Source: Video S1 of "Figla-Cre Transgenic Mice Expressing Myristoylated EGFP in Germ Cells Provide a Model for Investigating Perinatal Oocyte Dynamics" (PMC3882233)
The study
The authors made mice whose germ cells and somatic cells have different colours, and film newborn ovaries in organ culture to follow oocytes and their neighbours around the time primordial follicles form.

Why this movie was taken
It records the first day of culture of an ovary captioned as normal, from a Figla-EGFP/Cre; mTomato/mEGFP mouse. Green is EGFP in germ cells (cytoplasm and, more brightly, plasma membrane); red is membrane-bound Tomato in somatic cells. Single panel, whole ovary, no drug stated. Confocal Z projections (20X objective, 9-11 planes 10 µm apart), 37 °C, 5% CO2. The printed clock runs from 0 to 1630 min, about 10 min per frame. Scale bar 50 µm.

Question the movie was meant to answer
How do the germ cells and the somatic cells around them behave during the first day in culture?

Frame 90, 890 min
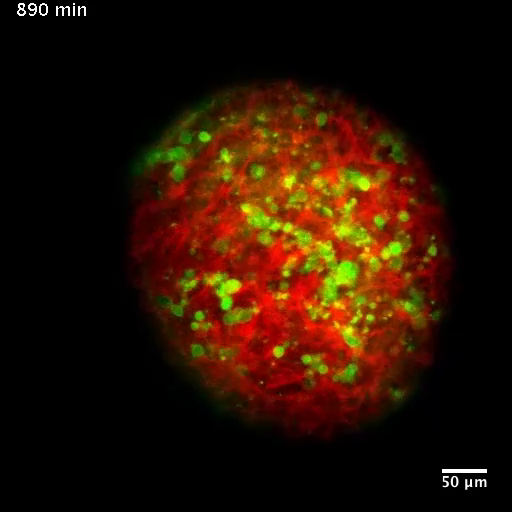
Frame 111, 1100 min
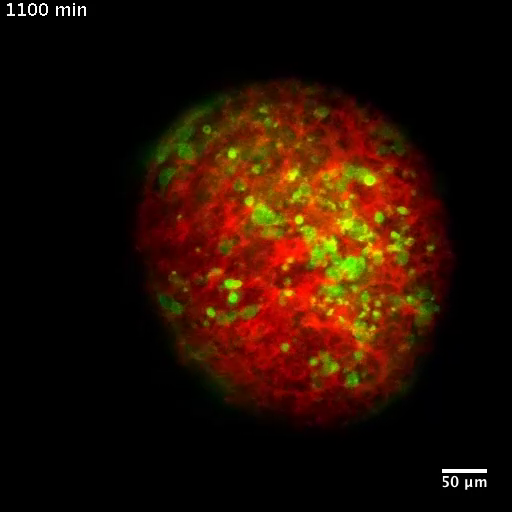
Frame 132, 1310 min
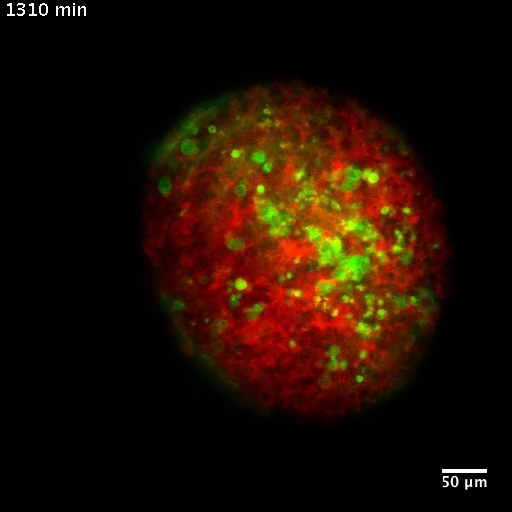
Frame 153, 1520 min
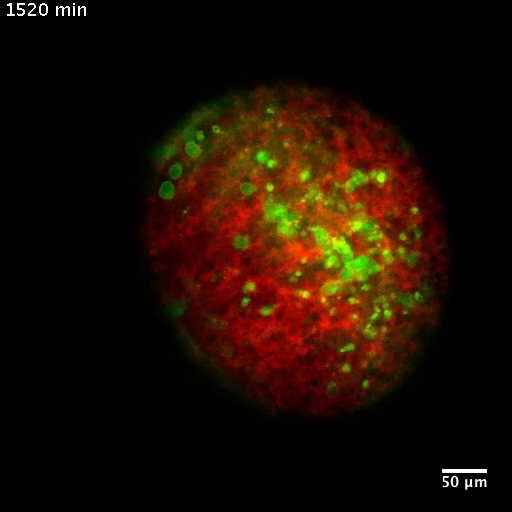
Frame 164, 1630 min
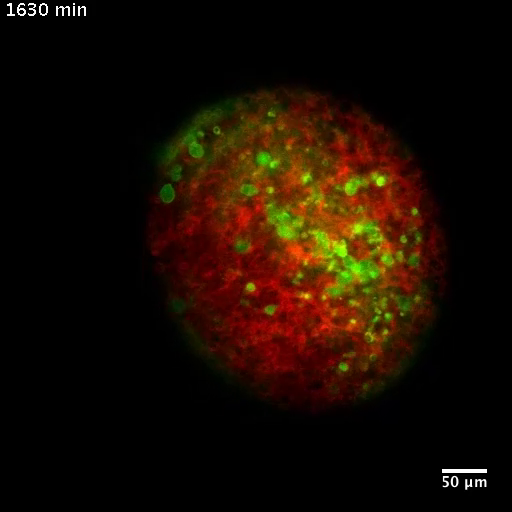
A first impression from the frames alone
Oocyte bodies seem to be lost by two kinetics: abrupt loss within one 10 min interval, or shrinkage over tens of minutes to hours. Seen: a bright solitary body near the central nests is present at 1110 and 1160 min and absent at 1210. My notes time its main loss to 1160-1170 and another loss to 1460-1470 min, whereas other cells dim, fragment or shrink gradually. Established: membrane rupture releases soluble EGFP at once, whereas apoptotic shrinkage and fragmentation retain it longer. Inference: there may be two death routes, or one route followed by abrupt engulfment. A membrane reporter should leave a husk after rupture, so near-complete loss favours removal or movement out of depth.

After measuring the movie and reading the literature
Dying egg cells lose green in one step
In one cultured newborn mouse ovary, four dying egg-cell bodies dropped to about a third of their green glow, three within ten minutes and one less cleanly, each leaving a dim remnant in place, but fading times across the ovary form no clear two classes.

The claim needs loss times that fall into two groups, and they do not clearly do so. Among 35 traced losses the duration runs from one to 36 frames, median five; only 3 of 35 take one frame, and one broad distribution fits as well as two. One of the fits, on untransformed step size, favoured two groups, as skew alone could do. Not every trace was checked by eye. Deeper stacks, a membrane-impermeant dye and a caspase reporter do not exist for this movie.

The abrupt losses themselves are real. A bright body above the central nests loses more than half its green signal between 1160 and 1170 min, another between 1460 and 1470 min. Their neighbours do not change (median ratio 1.00 and 0.99), and the strict search finds four losses and no time-reversed gains. A looser tracer does give some reversed events (7 against 47), so depth movement is not wholly excluded.

Of six abrupt losses inspected, four leave a dim remnant in the same place with 28-35% of the green. One of those four falls in a single step only in the second projection. The other two leave almost nothing. The reader took near-complete loss without a husk as favouring removal; for the four, that premise is wrong.

The cause is untested. Rupture of a shrunken apoptotic body, leaking soluble EGFP and leaving membrane-bound EGFP, fits best. Two points count against it: membrane EGFP is described as the brighter part, and one remnant brightens again. Acid quenching after engulfment predicts that red should persist. It partly does in one body and does not in the only other informative one, so I lowered it.

The movie is the same recording as Video S4, captioned Figla null, shifted by 73 frames (correlation about 0.82; 0.10-0.13 for the others). The square promised for the normal first-day movie is in the S3 file. This ovary is therefore very probably Figla null, and S4 is not an independent repeat. Neither independent movie shows a clear repeat; inspected hits were an arrowhead, edge events and one unclear patch.

The paper reports disappearance, caspase dependence and phagocyte contact, without loss times. The nearest live-imaging study uses a 1.5 h interval. What remains new is small: a fast green step with a remnant in four bodies of one mutant ovary. Corpse lysis and acid quenching are both known.

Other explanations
1. EGFP quenched by acid after engulfment or by neighbours, about 20% (lowered). For: B keeps more red than green in fixed apertures (S4: green 119 to 28, red 51 to 31) and is notched at frames 144 and 146. Against: tracked apertures give B red 0.62 (this movie) and 0.39 (S4) against green 0.28 and 0.25, but body a, the only other body with measurable red in both projections, loses red as much as green (0.11 and 0.29 against 0.35 and 0.32); A is weak in red (19 before), c has none. So 1 of 2 informative bodies. Bafilomycin did not change oocyte loss.
2. Engulfment with removal, about 15% overall; for the two losses without remnant it is as good as any. Against for the four: remnant stays.
3. Movement between 10 µm planes, about 10%. For: sparse planes; the loose tracer gives some reversed events. Against: a, B and c drop in both projections at the same time; A does not appear in S4 planes afterwards; strict detector 4 to 0.
4. Focus, bleaching or splice, <3%: neighbours unchanged.
5. Two distinct death routes, about 7%: durations continuous, one fit of three against that.

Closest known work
Nearest opened: PMC12796176 (passages): live imaging of mTmG perinatal mouse oocytes; sacrificed oocytes form debris taken up by surviving oocytes. Same tissue and similar reporter; its 1.5 h interval cannot resolve a 10 min step. What is left as new: the step within one 10 min interval and the stationary remnant at about a third of the signal, in one mutant ovary.
PMC3882233 (source, opened): disappearance, caspase dependence, phagocytes; no loss kinetics.
PMC11024195 (passages): EGFP in apoptotic cargo quenches in acid phagosomes while mCherry persists; not oocytes.
PMC8720079 (passages): apoptotic cells proceed to secondary necrosis with gradual membrane permeabilisation; cell line.
PMC12716865 (passages): review; mouse fetal nurse cells acidified asynchronously beside pregranulosa cells.
PMC9708067 (passages): mouse cyst oogenesis and nurse cell turnover; no loss kinetics in what I read.
PMC6613820, PMC4553390: title and opening only.

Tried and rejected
Two-component loss times: not favoured for durations; favoured only for untransformed largest step. Red retention as a sign of acid quenching: 1 for, 1 against; uninformative in the rest of S4, where most bodies have no red above background. A suspected step at (203,261) was a tracking break: the body moved and stayed bright. (298,348) in S4, first read as an instant loss, is a drawn arrowhead being removed, as is one S2 hit. B's late fits (S4 red from frame 155, this movie's green at 158-159) widen into background and were not used. S3 has 15 jumps.

